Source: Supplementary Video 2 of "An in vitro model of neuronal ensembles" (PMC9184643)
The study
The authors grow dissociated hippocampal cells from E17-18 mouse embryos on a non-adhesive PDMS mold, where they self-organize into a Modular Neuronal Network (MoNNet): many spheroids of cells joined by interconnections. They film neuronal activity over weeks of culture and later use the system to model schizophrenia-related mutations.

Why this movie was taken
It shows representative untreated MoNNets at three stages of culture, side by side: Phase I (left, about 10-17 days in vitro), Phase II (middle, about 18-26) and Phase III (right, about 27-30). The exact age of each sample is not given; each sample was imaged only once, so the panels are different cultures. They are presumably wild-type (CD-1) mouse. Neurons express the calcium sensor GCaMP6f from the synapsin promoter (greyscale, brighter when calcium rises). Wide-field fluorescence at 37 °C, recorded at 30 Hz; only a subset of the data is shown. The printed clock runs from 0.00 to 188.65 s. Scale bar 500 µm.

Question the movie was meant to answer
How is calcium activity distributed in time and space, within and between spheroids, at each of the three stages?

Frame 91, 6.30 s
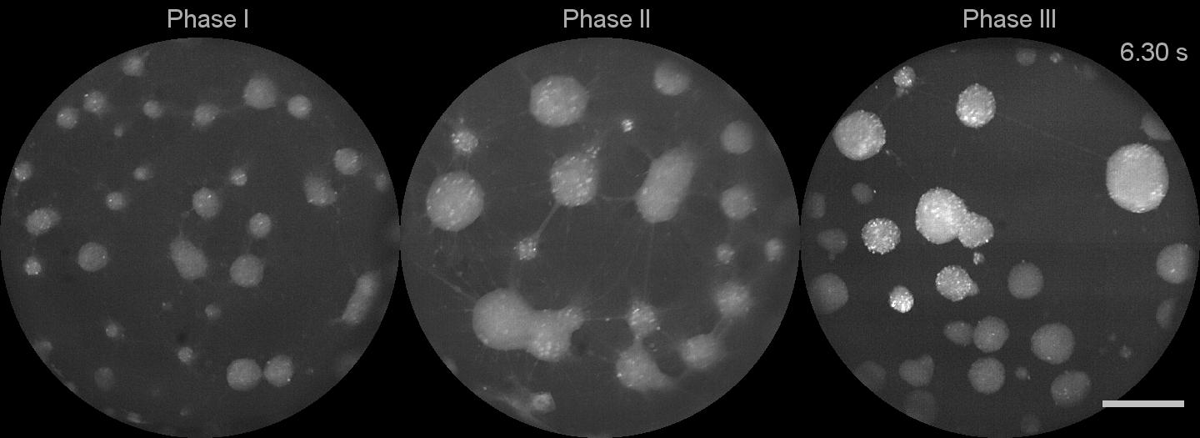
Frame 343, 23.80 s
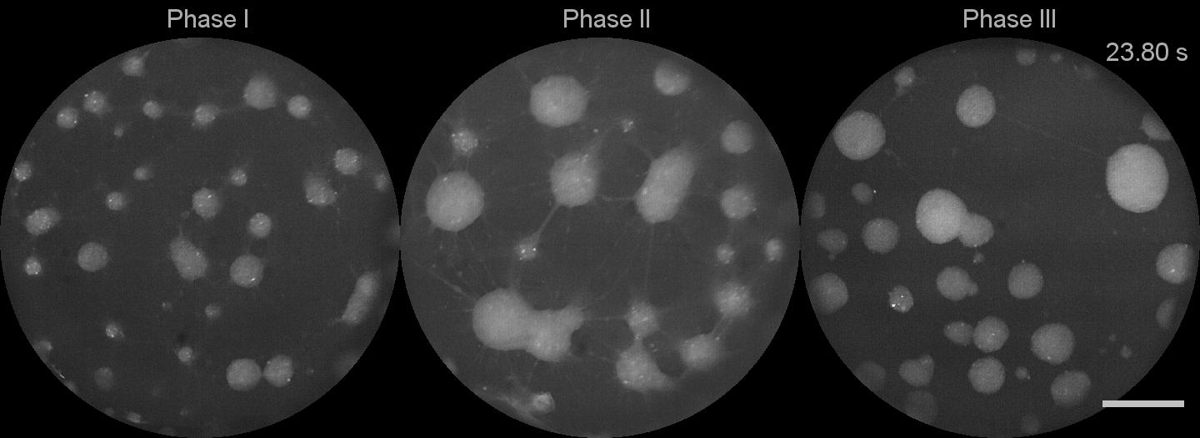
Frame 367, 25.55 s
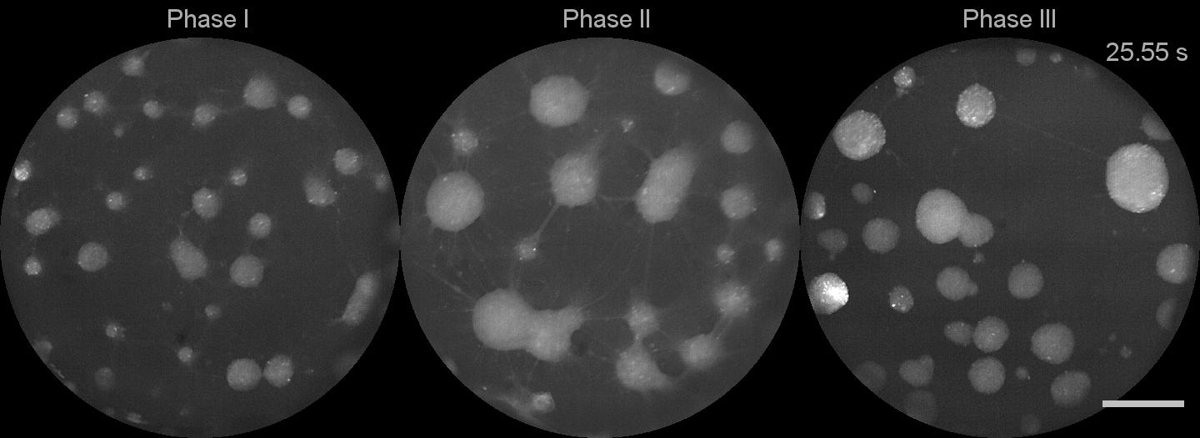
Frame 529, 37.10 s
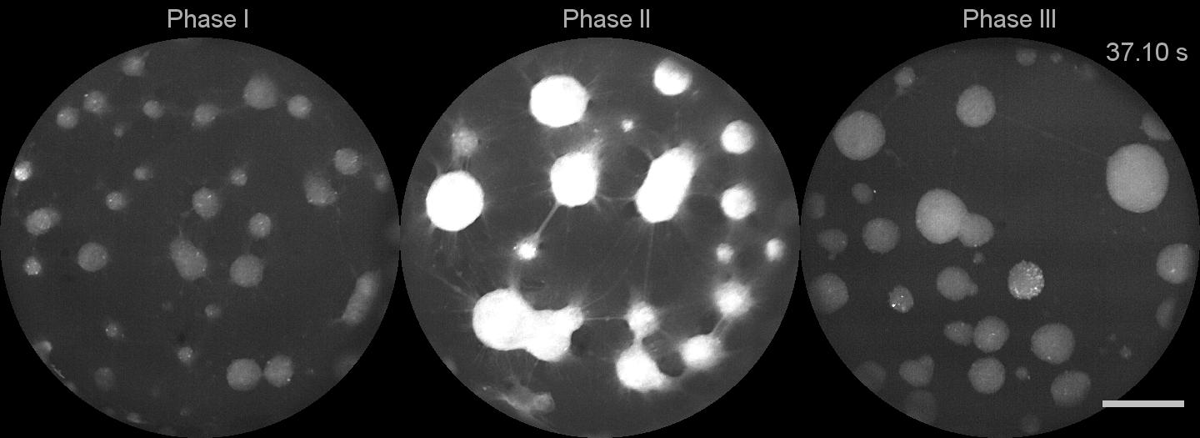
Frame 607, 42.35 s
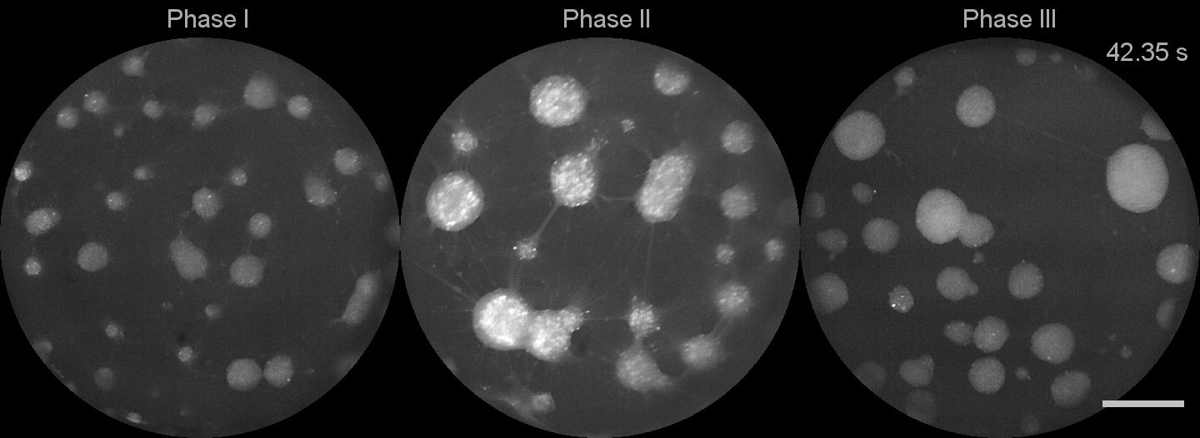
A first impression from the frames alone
The fused pair skips every upper-group burst that comes within about 20 s of its own last firing and joins every one after about 23 s or more. Using the note times, the pair fires near 5, 51, 75, 129 and 173 s, and stays at rest when the upper group fires near 24, 95 and 141 s. Time since its own last firing is about 12, 19 and 20 s for the three failures and about 23, 43, 46 and 54 s for the four joins, so the two sets do not overlap. The summary says recruitment did not follow rest time consistently. For this spheroid it does. If chance placed the three failures among seven trials, they would be the three shortest gaps 1 time in 35. The strand-linked partners fire again after only 10 to 12 s, so refractoriness would belong to a spheroid rather than to the network. Slow vesicle refilling, a slow potassium current or lasting inhibition could set such a gate. The pair could thus decide whether an upper burst stays small or becomes wide. The 20 versus 23 s margin is narrow and was chosen after the fact.

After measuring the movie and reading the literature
A fused spheroid pair skips closely spaced bursts
In one roughly four-week culture of linked neuron balls, a fused pair stayed silent in the three neighbouring bursts (of seven) that came within 20 s of its own last firing and joined the four that came after 23 s or more, but the neighbours' own rest predicts the same outcome, so the movie cannot show that the pair itself needed to recover.

The tests that would decide this finding came out undecided or could not be run. No stimulation at set delays exists, and in this movie the fused pair's rest and its neighbours' rest give the same answer for every trial.

The observation itself holds. The pair fires at 4.55, 51.1, 74.55, 128.45 and 172.2 s, each time with the upper group, and stays silent when that group fires at 23.8, 94.5 and 140.7 s. All three bursts arriving 12.3 to 20.0 s after its last firing are missed; all four arriving after 23.5 to 53.9 s are joined. During the misses it brightens by at most 1.5%, against about 70% in a burst.

Several measurements speak against reading this as refractoriness of the pair. The upper group's own interval splits the seven trials equally well: 12.3 to 20.0 s before misses, 23.5 to 34.0 s before joins. The chance value is 2 in 35, not 1 in 35, before allowing for the choice of spheroid and cut. At 162 s the largest upper spheroid fires alone; the pair, rested for 33.6 s, does not follow. That is a weak counterexample because the other upper spheroids were silent too, but counting it removes the perfect split (p=0.071). Burst size does not increase with rest, so gradual vesicle refilling gains no support.

Some evidence favours recovery of some kind. At 23.8 and 140.7 s the upper bursts reached 93-105% of the peaks, and 113-128% of the areas, of the burst at 51.1 s that recruited the pair. Weak input therefore cannot explain these two misses; it might explain the one at 94.5 s. Three lower-left spheroids also join more after longer rests (p=0.010). Yet their own rest is not significantly better than the upper interval (p=0.35), and the effect is unproven when only bursts including the pair are counted (p=0.167). All these tests were chosen after the fact, on eight bursts in one culture.

None of five other movies repeats the pattern: the Video 1 network, DIV49 and DIV64 cultures, bicuculline-treated network and Video 8 give none, and Video 6 had no testable spheroid. The Phase II panel shows it, but the trigger's interval predicts equally well.

The parts of the source paper read, Fig. 1 and the supplementary legends do not discuss it; Supplementary Fig. 2a could not be viewed. Interval-dependent network responses are known in flat cultures, and refractory skipping from retinal waves. What remains is one tidy seven-trial example of a familiar behaviour, with cause and location untested.

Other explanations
1. Chance plus after-the-fact choice of spheroid, predictor and cut, about 30%. For: p=0.057 before multiplicity (0.071 with the 162 s burst), no repeat in 5 movies. Against: 12-follower test p=0.008, also post hoc. 
2. Group-level gate: upper bursts after a short interval do not transmit outward; about 20%, included in the 40% above. For: perfect separation, p=0.029. Against: left-edge spheroids fire with the 23.8 s burst, and left- and top-edge ones with the 140.7 s burst, so not all outward coupling failed. 
3. Different burst routes bypassing the pair, about 20%. For: at 140.7 s top-right spheroids lead by about 0.3 s and edge spheroids co-fire at 2 of 3 failures. Against/limit: most onsets share one 0.35 s step, so direction is unresolved. 
4. Weak relay, about 7% overall: at 94.5 s U2, near a strand pointing to the pair, reaches 32% of its 51.1 s peak. Explains at most 1 of 3 failures. 
5. Artefact (missed bursts, clipping, splice, bleaching), below 3%: traces are clean.

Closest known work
Nearest opened: PMC3240185 (meeting abstract): in flat cortical cultures the preceding interval best predicts network-burst length, and evoked responses lengthen with time since the last burst, also with GABA-A blocked. Same: recent bursting lowers responsiveness. Differs: graded response of a whole network; here all-or-none participation of one module. What is left as new is only that 7-trial module-level example. 
PMC2098868 (opened by keyword): retinal-wave model in which activity-dependent refractory periods decide where waves spread. Same: recently active places are skipped; differs: cells in retina, model. 
PMC4256014 (not opened, abstract): shifting mosaic of recruitable and refractory cells that can or cannot join waves; conceptually nearest to skipping. 
PMC4154651 (keyword query only, no match; abstract): interconnected neuron clusters activating in burst sequences; concerns functional connectivity. 
PMC4446271 (not opened, listing): reverberation driven by synaptic depression-facilitation in small hippocampal networks.

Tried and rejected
Missed firing of the pair: none found. Partial activation at failures: only a rise of 1.5% or less. Weak upper burst as the cause: rejected for 23.8 and 140.7 s, possible for 94.5 s. Larger pair bursts after longer rest: no. Number of followers tracking the upper interval: not detectable (rho 0.26, p=0.57). Own rest beating the upper interval: not shown, for the pair (difference 0, p=0.77) or L1-L3 (0.20, p=0.35). L1-L3 rest effect given that the pair fired: p=0.167. A 20 s gate common to all spheroids: rejected, since the tiny satellite fires again after 3.9 and 8.0 s and the upper group after about 12 s. Onset order as a test of direction: limited by 0.35 s sampling. The first Video 4 scan used a wrong clock and was redone (a check stopped after DIV49). Followers within a panel share bursts and are not independent.

